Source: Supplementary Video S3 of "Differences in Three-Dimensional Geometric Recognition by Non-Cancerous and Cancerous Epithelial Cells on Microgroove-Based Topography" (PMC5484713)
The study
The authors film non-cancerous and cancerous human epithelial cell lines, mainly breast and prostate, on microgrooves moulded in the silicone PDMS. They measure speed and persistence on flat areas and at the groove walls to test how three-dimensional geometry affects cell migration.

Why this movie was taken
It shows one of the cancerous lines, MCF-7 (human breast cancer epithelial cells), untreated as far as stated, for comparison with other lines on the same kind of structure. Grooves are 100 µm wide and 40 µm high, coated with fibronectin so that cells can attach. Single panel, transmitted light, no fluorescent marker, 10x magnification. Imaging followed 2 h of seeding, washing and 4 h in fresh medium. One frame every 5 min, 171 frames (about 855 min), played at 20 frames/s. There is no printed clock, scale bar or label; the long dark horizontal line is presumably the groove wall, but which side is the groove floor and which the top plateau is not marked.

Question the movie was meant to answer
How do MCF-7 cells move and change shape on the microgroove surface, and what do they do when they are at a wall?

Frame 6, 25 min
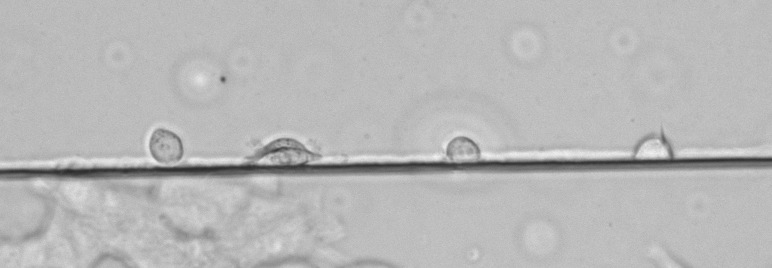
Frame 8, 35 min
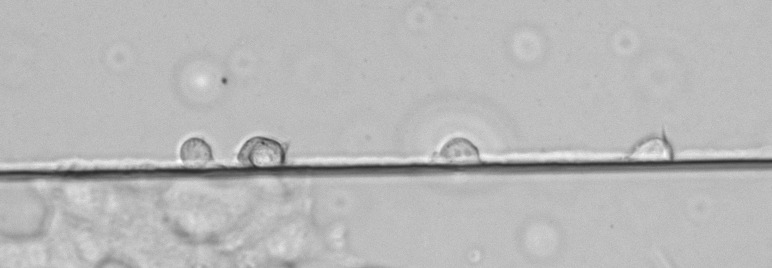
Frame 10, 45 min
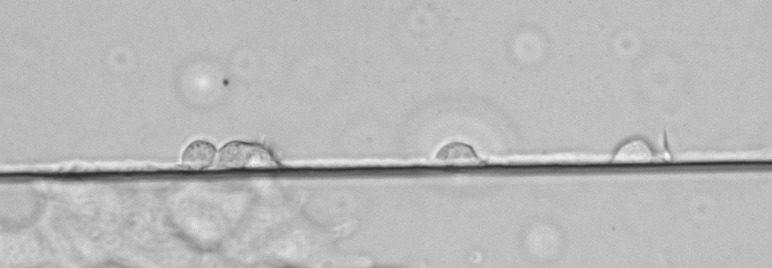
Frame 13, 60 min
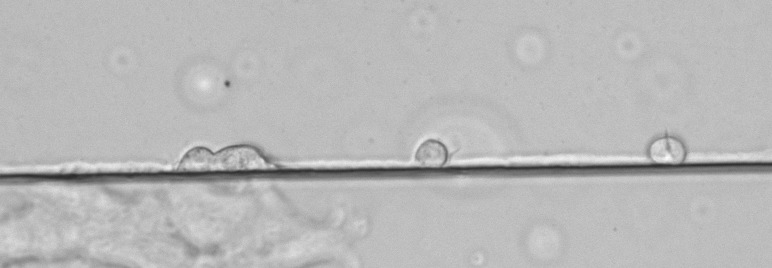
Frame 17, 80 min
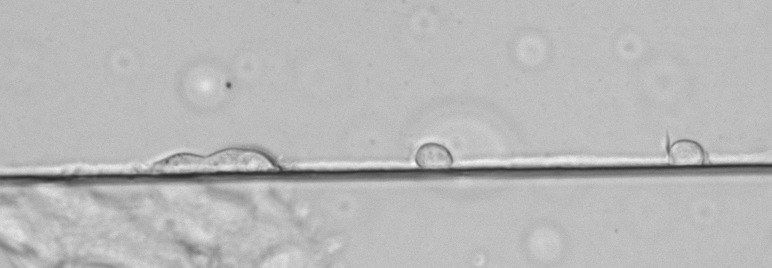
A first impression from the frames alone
One 'cell' may hold another: a recurring inner round outline, later replaced by several bodies. Seen: a round body sits under an outer arch or crescent at 20-35 min. An inner outline returns at 70 min and at 190-265 min. The body is compact with a thick rim and internal rings at 315-340 min. At 435 min it is one large mass with a shoulder, and by 460 min it is replaced by several round, overlapping outlines. Known: MCF-7 is a classic line for entosis, in which a poorly attached epithelial cell invades a neighbour through cadherin contact and Rho/myosin contraction, and inner cells can be released alive. Inference: weakly attached cells held against a wall are in a state that could favour partial or reversible cell-in-cell behaviour, and release would explain the extra bodies without division. A cell draped over another, or pressed behind it against the wall, gives the same projection.

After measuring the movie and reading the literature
Overlapping cells at a wall, not clearly nested
In one movie, breast cancer cells pressed against a groove wall overlap so that one seems to sit inside another, but most of these images fit cells lying over each other, and the later rise in number is probably, though not certainly, ordinary division.

First, the limits. Proving one cell inside another needs labelled membranes, nuclei or depth images, and this movie has none. My substitute, a detector of inner discs, failed its control: it scored the visible disc no better than the free left cell. This is one pair and one cluster in the only MCF-7 movie.

The reader saw a wall 'cell' with a recurring inner outline, later replaced by several bodies, and suggested reversible entosis. I checked five episodes. At 20-35 min a dark crescent arches over a paler round body; 5-10 min later two cells lie side by side. At 70 min the 'inner outline' is a junction between touching cells. At 180-225 min the second outline runs beyond the first (x=319 and 335 at 210 min), so these cells overlap. At 315-345 min the rim is thick, but I find no internal ring above texture. At 460-480 min a smaller disc sits in a 40 px circle, its edge at or just past the circle, within fit error. So one episode shows clear overlap, one is a junction, one lacks the ring, and two remain undecided.

A plain cause is geometry: the wall is vertical and viewed from above, so cells at different heights project on to each other (inferred). Nested-looking contours occur at walls in 3 of 5 other movies opened, including single MCF-10A cells and an MDA-MB-231 body that protrudes past its apparent host.

At 455 min about four bodies match about four incoming cells, so no release is needed by then. Between 480 and 485 min the top and left bodies each become two. I favour division at about 60%. The left cell, followed in every frame from 365 min, was spindle-shaped at 405 min, round from 410 to 480 min, then two. The top pair's volume ratio at 485 min, 0.86, resembles the one RWPE2 division measured (0.89). Against this, the ratio rises to about 1.35 at 495 min, the left cell had rounded before without dividing, two splits within five minutes is a coincidence, and no furrow is seen. There is no splice.

The source paper's five main figures and supplement do not describe nesting. The nearest paper, PMC5624876, already shows entosis in adherent MCF7 with 4 of 13 inner cells exiting. What would be new is only the wall setting, and it is not shown.

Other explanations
1. Entosis or partial cell-in-cell with live release: about 12-15%. For: known in MCF-7 with release (PMC5624876); crescent at f8; disc in circle at f93-f97; my detector cannot exclude hidden inner cells; release from a cell could also roughly conserve volume. Against: crossing outlines at 180-225 min, separation within minutes at 35-45 min, no clear vacuole. 
2. One folded cell or edge-on lamella/nucleus: about 10% for some early outlines. For: concentric contours in single MCF-10A wall cells. Against: two separable bodies at f9-f12. 
3. Bodies sliding apart in depth, no division at 485 min: about 25-30%. For: partners at different focus, top volume ratio up to 1.35, left up to about 1.3. Against: at f98 each product is smaller than the body it replaced, and the left one was tracked as one body beforehand. 
4. Splice or time jump: under 3%.

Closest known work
Nearest: PMC5624876 (opened): entosis in adherent MCF7 at 1.5-2%; 9 of 13 inner cells degraded, 4 of 13 exited. Same: line and live release. Differs: flat culture, hourly images over 80 h, enclosure confirmed by electron microscopy. Left as new if the reader were right: only the groove-wall setting and a minutes-long timescale, neither shown here. 
PMC5505699 (opened): in MCF7, cell-in-cell formation coincides with division. Differs: no entry is shown here. 
PMC12524069 (opened): total entotic index 5.4% in control MCF7; escape noted. 
PMC7145876 (opened): MCF7 on microgrooves of varied wall angle; no entosis in the passages found. 
PMC5484713: source paper.

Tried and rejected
Whole-frame Hough search: dominated by background rings. Inner-disc detector: failed, because scores in the visible-disc control overlap those of the free cell, so my earlier argument from a 'ring-free' left cell is withdrawn beyond concentric rings. Volume conservation as proof of division: weakened, since ratios vary from 0.86 to about 1.35 across f98-f101. Fits for the mid disc and lower left body are imprecise. Cell number from projected area was dropped because depth is unknown. Splice at f97-f98 rejected.

